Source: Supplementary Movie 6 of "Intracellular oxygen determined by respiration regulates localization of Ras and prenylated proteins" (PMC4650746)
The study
The authors culture two human prostate cancer cell lines, LNCaP (well differentiated) and PC-3 (poorly differentiated), under different oxygen levels. They film fluorescently tagged proteins that normally receive a lipid (prenyl) group, to test whether oxygen inside the cell has any bearing on where these proteins are found.

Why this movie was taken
It is the live time course for one of these proteins, H-Ras, in LNCaP cells placed in raised oxygen (40% O2, 5% CO2, 37 °C) in a stage-mounted atmosphere box on a laser confocal microscope. Cells were transiently transfected with EGFP-H-Ras, so green shows the tagged H-Ras and expression can differ from cell to cell. Single panel, green channel only. The printed clock runs from 0 to about 5 h 55 min over 72 frames, so about 5 min per frame. Scale bar 10 µm.

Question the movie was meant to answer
Does the distribution or brightness of EGFP-H-Ras within the cell change during exposure to 40% oxygen, and if so, where and how soon?

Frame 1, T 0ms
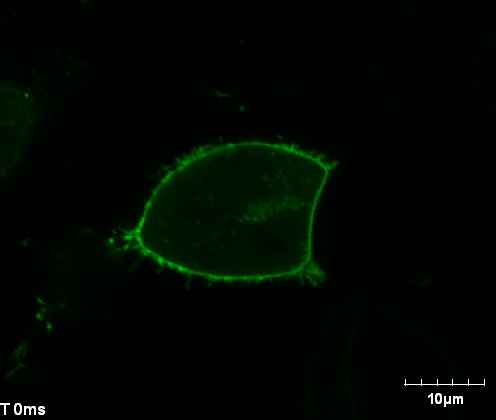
This LNCaP prostate cancer cell concentrates its EGFP-H-Ras at the plasma membrane, where Ras normally relays growth-factor signals. From other work, H-Ras is made as a soluble protein. A farnesyl lipid added to its C-terminal cysteine lets it associate weakly with internal membranes, and two palmitates, added at the Golgi, supply the second signal for delivery to the surface (PMC7893820). Palmitates are removed and replaced, so the surface pool is a steady state that depends on ongoing lipidation and traffic. The experiment asks whether 40% oxygen shifts that balance.

At clock zero the tagged protein outlines the cell as a thin continuous rim and fills fine surface projections, probably filopodia or retraction fibres, which are nearly absent from the concave edge, possibly because an unlabelled neighbour lies there. The interior is only about a fifth as bright as the rim, but it is faintly filled throughout, so a diffuse pool already exists. That pool includes a smooth region beside the concave edge with a darker body inside, probably a nucleus and nucleolus. A granular, elongated patch borders it and puncta lie farther off, probably Golgi and carriers, though no organelle marker confirms this. Other cells in the field are much fainter, probably from lower expression or a different optical level.

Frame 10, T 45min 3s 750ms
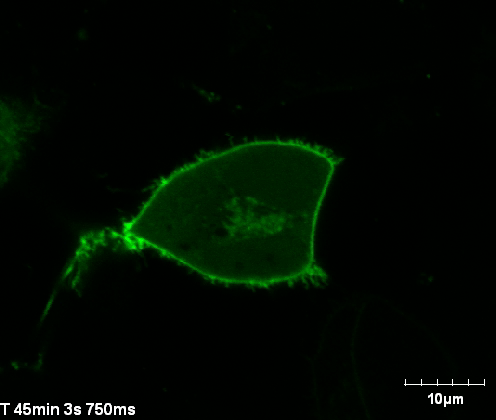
The cell gains H-Ras in every compartment through the first 45 minutes, fastest inside. The diffuse interior brightens steadily from the first frames, to about 1.6 times its starting level at 45 min, while the continuous rim brightens by roughly 10-20%. The rim therefore loses nothing visible, but its lead over the interior falls from nearly fivefold to about three and a half. Continued synthesis from the transfected plasmid could supply the gain, with slower lipidation or export, or lipidation saturating, tilting it inward.

The granular patch, probably Golgi or recycling membranes, becomes broader and brighter and sits nearer the cell centre. It lies between two smooth regions, whose edges against the grainier cytoplasm are clear by 40 min and which are probably nuclei or nuclear lobes. The dark body near the concave edge shrinks to small spots by 40-45 min, as a nucleolus leaving the optical plane would; other dark bodies in the cytoplasm are probably vacuoles or droplets.

The opposite pole narrows and now joins a long, projection-covered process. Fragments marked this path at clock zero, so the process probably existed and has partly come into focus. A focal shift may therefore contribute to the interior changes too.

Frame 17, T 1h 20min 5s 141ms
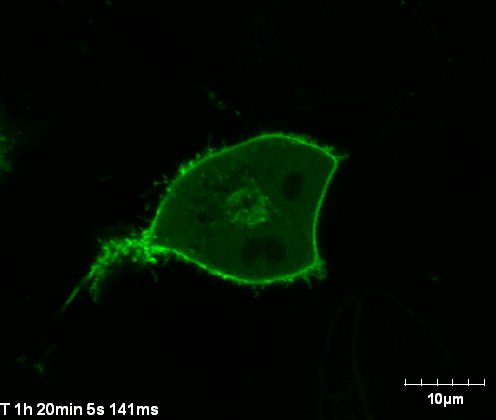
The cell keeps accumulating H-Ras both inside and at its surface. By 1 h 20 min the diffuse pool has reached about twice its starting level and the unbroken rim about 1.3 times, so the interior is still gaining on the plasma membrane without draining it. The smooth regions on either side of the granular patch are nearly as bright as the cytoplasm, so much of the new interior protein is probably soluble and enters the nuclei. Large dark bodies sharpen within them: the one near the concave edge, small at 45 min, is broad by 1 h and bilobed by 1 h 10 min, while the other region's appears faintly at 55 min and is plain by 1 h 15 min. These are probably nucleoli, which exclude the protein, coming into the optical plane. Under-lipidation would explain a nuclear and cytosolic pool, as would expression outpacing prenylation.

The presumed Golgi patch condenses into a compact tangle around a dark centre. The cell body pulls back about 2 µm from its pointed pole, and the trailing process follows, losing its visible far end.

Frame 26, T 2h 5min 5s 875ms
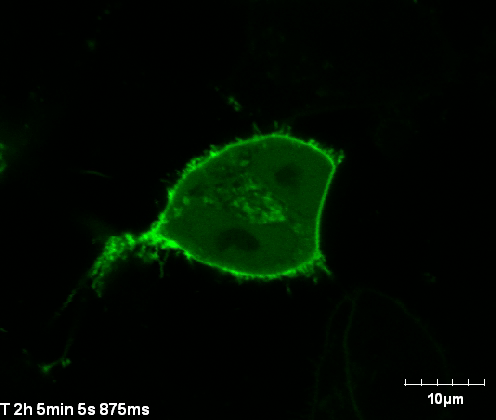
The cell is still filling with diffuse H-Ras, which by 2 h 5 min is nearly three times its starting level and has risen more than 40% since 1 h 20 min. The rim stays continuous and brightens too, but by less, to about 1.5 times. The plasma membrane's lead over the diffuse pool has now fallen from nearly fivefold to about two and a half, so the balance has shifted inward even though the surface is gaining protein.

The presumed Golgi or recycling membranes also brighten, but no faster than the diffuse pool. Their ring-like tangle opens by 1 h 30 min into a wedge, and by 2 h brighter puncta and short tubules extend from it toward the process-bearing pole. These may be secretory or endocytic carriers, though membrane rearrangement or a small focal shift could look similar. The wedge has sharp edges against the two smooth regions, each containing a dark body, which strengthens the nuclear reading: the Golgi probably sits between two nuclei or two lobes of one.

The process's far end reappears as a thin strand near a branched tip, so its earlier loss was probably focal. Without a normal-oxygen control here, the internal gain cannot be assigned to oxygen.

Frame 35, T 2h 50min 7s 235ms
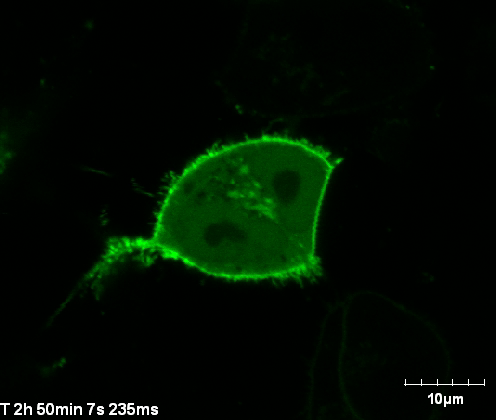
The cell keeps adding H-Ras to both its plasma membrane and its diffuse interior. Since 2 h 5 min each has brightened by roughly a fifth, so the ratio between them, which fell steeply before, now barely changes. Parallel growth fits continued synthesis better than transfer of protein from one pool to the other. Two dim neighbours also have brighter outlines than at clock zero, so accumulation is not confined to this cell.

The presumed Golgi or recycling membranes contract: puncta near the process-bearing pole largely disappear by 2 h 20 min, and the wedge narrows into a slanted cluster between the two smooth regions. The earlier outward spread was therefore temporary, as membrane rearrangement or a focal change would produce.

The nuclear reading strengthens: the upper dark body sharpens, and an oval boundary, probably a nuclear envelope, is clear around the bilobed one. Similar signal on both sides of it is consistent with soluble H-Ras entering the nucleus, though this does not show whether that pool lacks its lipid.

The cell's flank beside the process bulges outward, leaving a narrow neck, perhaps as cortical tension rounds the body.

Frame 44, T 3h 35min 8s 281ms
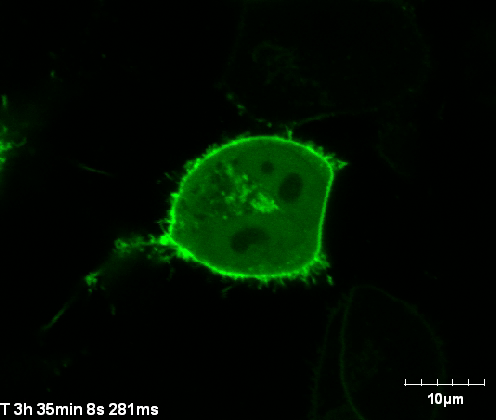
The cell continues to load H-Ras into its plasma membrane and interior together while it rounds up and draws away from its process. At 3 h 35 min the diffuse pool is almost a fifth brighter than at 2 h 50 min, and about four times its starting level; the continuous rim has about doubled since clock zero. Their ratio holds near 2.3, so total tagged protein is rising rather than moving inward from the surface.

The body retreats by up to about 1 µm at the process-bearing pole, and the process thins into separated bright patches. Contraction with weakening adhesion there is likely, though part of the process may have left the focal plane.

The presumed Golgi or recycling membranes broaden again, with a compact bright cluster and puncta reaching toward that pole. Relative to the rising diffuse pool they are little changed, so they are probably remodelling or shifting in focus rather than trapping an extra share.

A second, small round dark body appears in the upper smooth region from about 3 h 5 min and persists, probably another nucleolus entering the plane. The smooth regions are about as bright as the mottled cytoplasm beside the Golgi, which supports soluble H-Ras inside nuclei.

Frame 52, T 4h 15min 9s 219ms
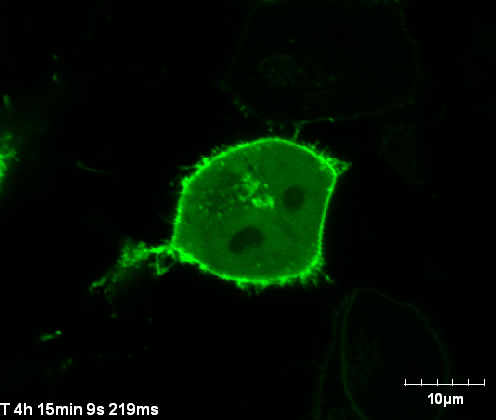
The cell still adds H-Ras to its plasma membrane and interior after more than four hours of 40% oxygen. Since 3 h 35 min the unbroken rim and the diffuse pool have each brightened by about a tenth, so no delayed loss from the surface has appeared and the balance between them is steady.

The presumed Golgi or recycling membranes remodel again. They send a thin spike between the two smooth regions at 3 h 50 min, then gather into a tighter cluster with fewer outlying puncta. A faint seam now runs along that gap, supporting two nuclei or two lobes pressed together. The small dark body fades away by 4 h 15 min and the larger one beside it dims and recovers, which fits nucleoli shifting through the focal plane.

The body retreats about another micrometre from its process, whose far strand breaks into fragments as membrane near the neck forms looped folds, probably slack from retraction. The adjacent flank straightens and the opposite edge becomes more concave, so simple rounding up no longer describes the shape change.

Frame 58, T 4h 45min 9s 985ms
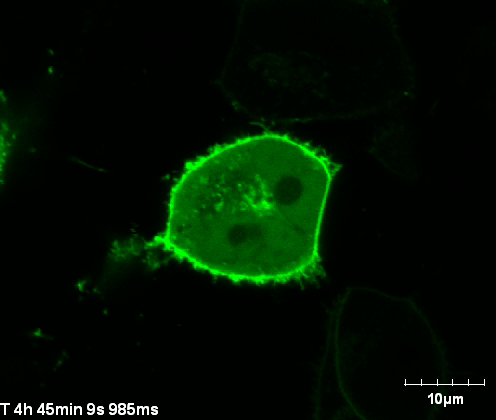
The cell keeps H-Ras in the same overall balance through 4 h 45 min while still slowly gaining it: over this half hour the unbroken rim and the diffuse interior each brighten by roughly 5-10%. Neither surface loss nor a further inward shift has appeared.

The presumed Golgi or recycling membranes loosen again. The tight cluster broadens by 4 h 25 min, and from about 4 h 30 min puncta and short tubules spread through the mottled cytoplasm toward the process-bearing pole, repeating the earlier reversible spread. The seam between the smooth regions sharpens into a thin line with small dark spots, and a bright punctum sits in it at 4 h 40 min. This looks like a narrow cytoplasmic cleft that can hold a carrier, strengthening the case for two nuclei or lobes. The upper presumed nucleolus enlarges while the bilobed one fades, probably because the nuclei shift relative to the focal plane.

The upright projection that bridged to the neighbour above this cell is lost from view after 4 h 30 min, while a slanted one beside it remains, so contact-seeking projections are turning over there. The pole stops retreating, though its looped folds become indistinct at the end.

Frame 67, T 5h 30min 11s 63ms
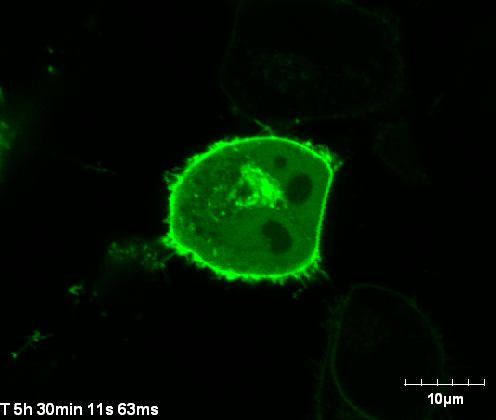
The cell is concentrating more H-Ras on its presumed Golgi or recycling membranes, which now brighten faster than the rest of the interior. Scattered puncta and tubules give way from about 5 h to a dense wedge, which by 5 h 30 min is a thick mesh partly around a dark centre. Its brightness relative to the diffuse pool rises by about a third over this interval. Cargo may be entering faster than it leaves, or membranes may be clustering around the centrosome. The rim stays continuous and the diffuse pool climbs a little further, so the gain need not come from the surface. Earlier clusters dispersed, and a focal shift may add to this one.

The bilobed nucleolus gradually moves about 4 µm toward the concave edge and tilts, suggesting nuclear rotation. The upper nucleolus shifts only about 1 µm, which favours two nuclei able to move separately. The small dark body reappears in the upper nucleus, supporting its passage through the focal plane. A bright punctum appears briefly beside the cleft at 5 h 15 min, probably a carrier.

The neck to the process thins to fine strands, so retraction probably continues. The slanted projection toward the neighbour above becomes long and distinct again by 5 h 20 min.

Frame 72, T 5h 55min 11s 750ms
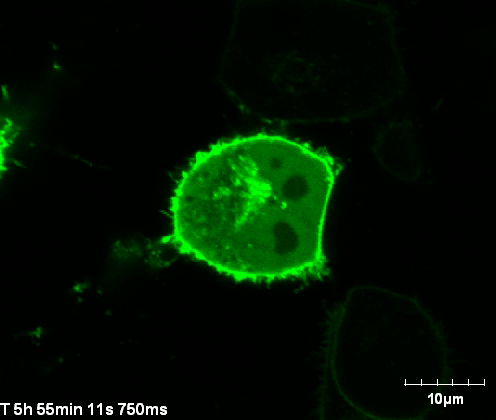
The cell ends the recording with more H-Ras in every compartment than it began with, and its plasma membrane is still loaded. The diffuse pool makes a small final gain. The presumed Golgi or recycling membranes stay concentrated but change shape: the mesh loses its dark centre and, from about 5 h 45 min, stretches into a band bent along both nuclei, its point facing the cleft. The membranes are probably rearranging against the nuclear surfaces rather than simply filling. Bright puncta sit in the cleft at 5 h 55 min, again probably carriers.

The process-bearing side rounds slightly inward and its surface looks more ruffled, while the far strand shrinks to spots, by retraction or loss of focus. The projection to the neighbour above breaks up from about 5 h 45 min.

Across six hours the diffuse interior rises more than fivefold at a nearly constant rate, while the rim rises at least twofold. Their ratio fell from nearly five to about two and a half in the first two hours, then drifted only slightly lower. Continued expression best explains the shared rise; the early inward tilt could reflect saturated or oxygen-impaired lipidation, or partly focal drift, and one cell without a control cannot separate them.

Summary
H-Ras reaches the plasma membrane through farnesylation, Golgi palmitoylation and vesicle delivery, so its location reports the balance of synthesis, lipidation and traffic. At clock zero this LNCaP cell holds EGFP-H-Ras most densely in its plasma membrane and fine projections, with a faint diffuse pool about a fifth as bright filling the interior. That pool brightens from the first frames and never levels off: it is about doubled at 1 h 20 min, fourfold at 3 h 35 min and more than fivefold at 5 h 55 min. Two smooth regions with dark presumed nucleoli are about as bright as the cytoplasm, so soluble protein probably enters nuclei. The plasma membrane never empties; its rim at least doubles. The presumed Golgi or recycling membranes repeatedly spread and gather, broadly keep pace with the diffuse pool, lag it in mid-movie and catch up after about 5 h. Meanwhile the cell body draws back from its long process, mostly between about 1 h and 4 h 15 min, and rounds on that side while its concave edge persists.

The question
Yes, both brightness and distribution change, but the movie answers only partly. Total EGFP-H-Ras rises in the membrane, cytoplasm, presumed nuclei and perinuclear membranes for the whole six hours. The relative shift is earlier: the rim is nearly five times as bright as the diffuse interior at T 0, about three and a half times at 45 min and two and a half times at 2 h 5 min, then drifts only slightly lower as both rise together. So there is an early inward tilt within overall accumulation, not visible loss from the surface. Dim neighbours also brighten, their outlines several-fold, against a flat background, and at a different rate from the bright cell, which favours continued expression over a simple drift in illumination. The inward tilt could come from oxygen-impaired lipidation, from prenylation saturating as expression climbs, from EGFP cleaved off the fusion, or partly from the focal shift that brings the process into view in the first 45 minutes. No normal-oxygen control is shown, so the movie cannot establish that oxygen is the cause.

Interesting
First, the dim neighbours, visible at 3 h 35 min and later, show outlines and internal patches but only a very weak diffuse pool, roughly a tenth to a sixth of their rim compared with over two-fifths in the bright cell. High expression may saturate prenylation in the bright cell. Confidence is low, since their interiors lie near the detection limit. Nuclear-to-rim ratios across expression levels, at both oxygen tensions and with a non-prenylatable C186S mutant, would test this.

Second, two smooth regions with presumed nucleoli flank a thin cleft at 4 h 45 min, with puncta there at 5 h 55 min, and by 5 h 30 min one nucleolus has moved about 4 µm while the other moved about 1 µm. The cell may be binucleate or have a lobed nucleus, with carriers using the gap. Confidence is moderate; a DNA dye, a lamin marker and z-stacks would decide.

Third, the retreating body leaves H-Ras-bearing fragments along its process, possibly retraction fibres or shed membrane that removes Ras from the cell. Confidence is moderate for retraction and low for shedding. Z-stacks with a membrane dye and adhesion marker, plus photobleaching for continuity, would test it.

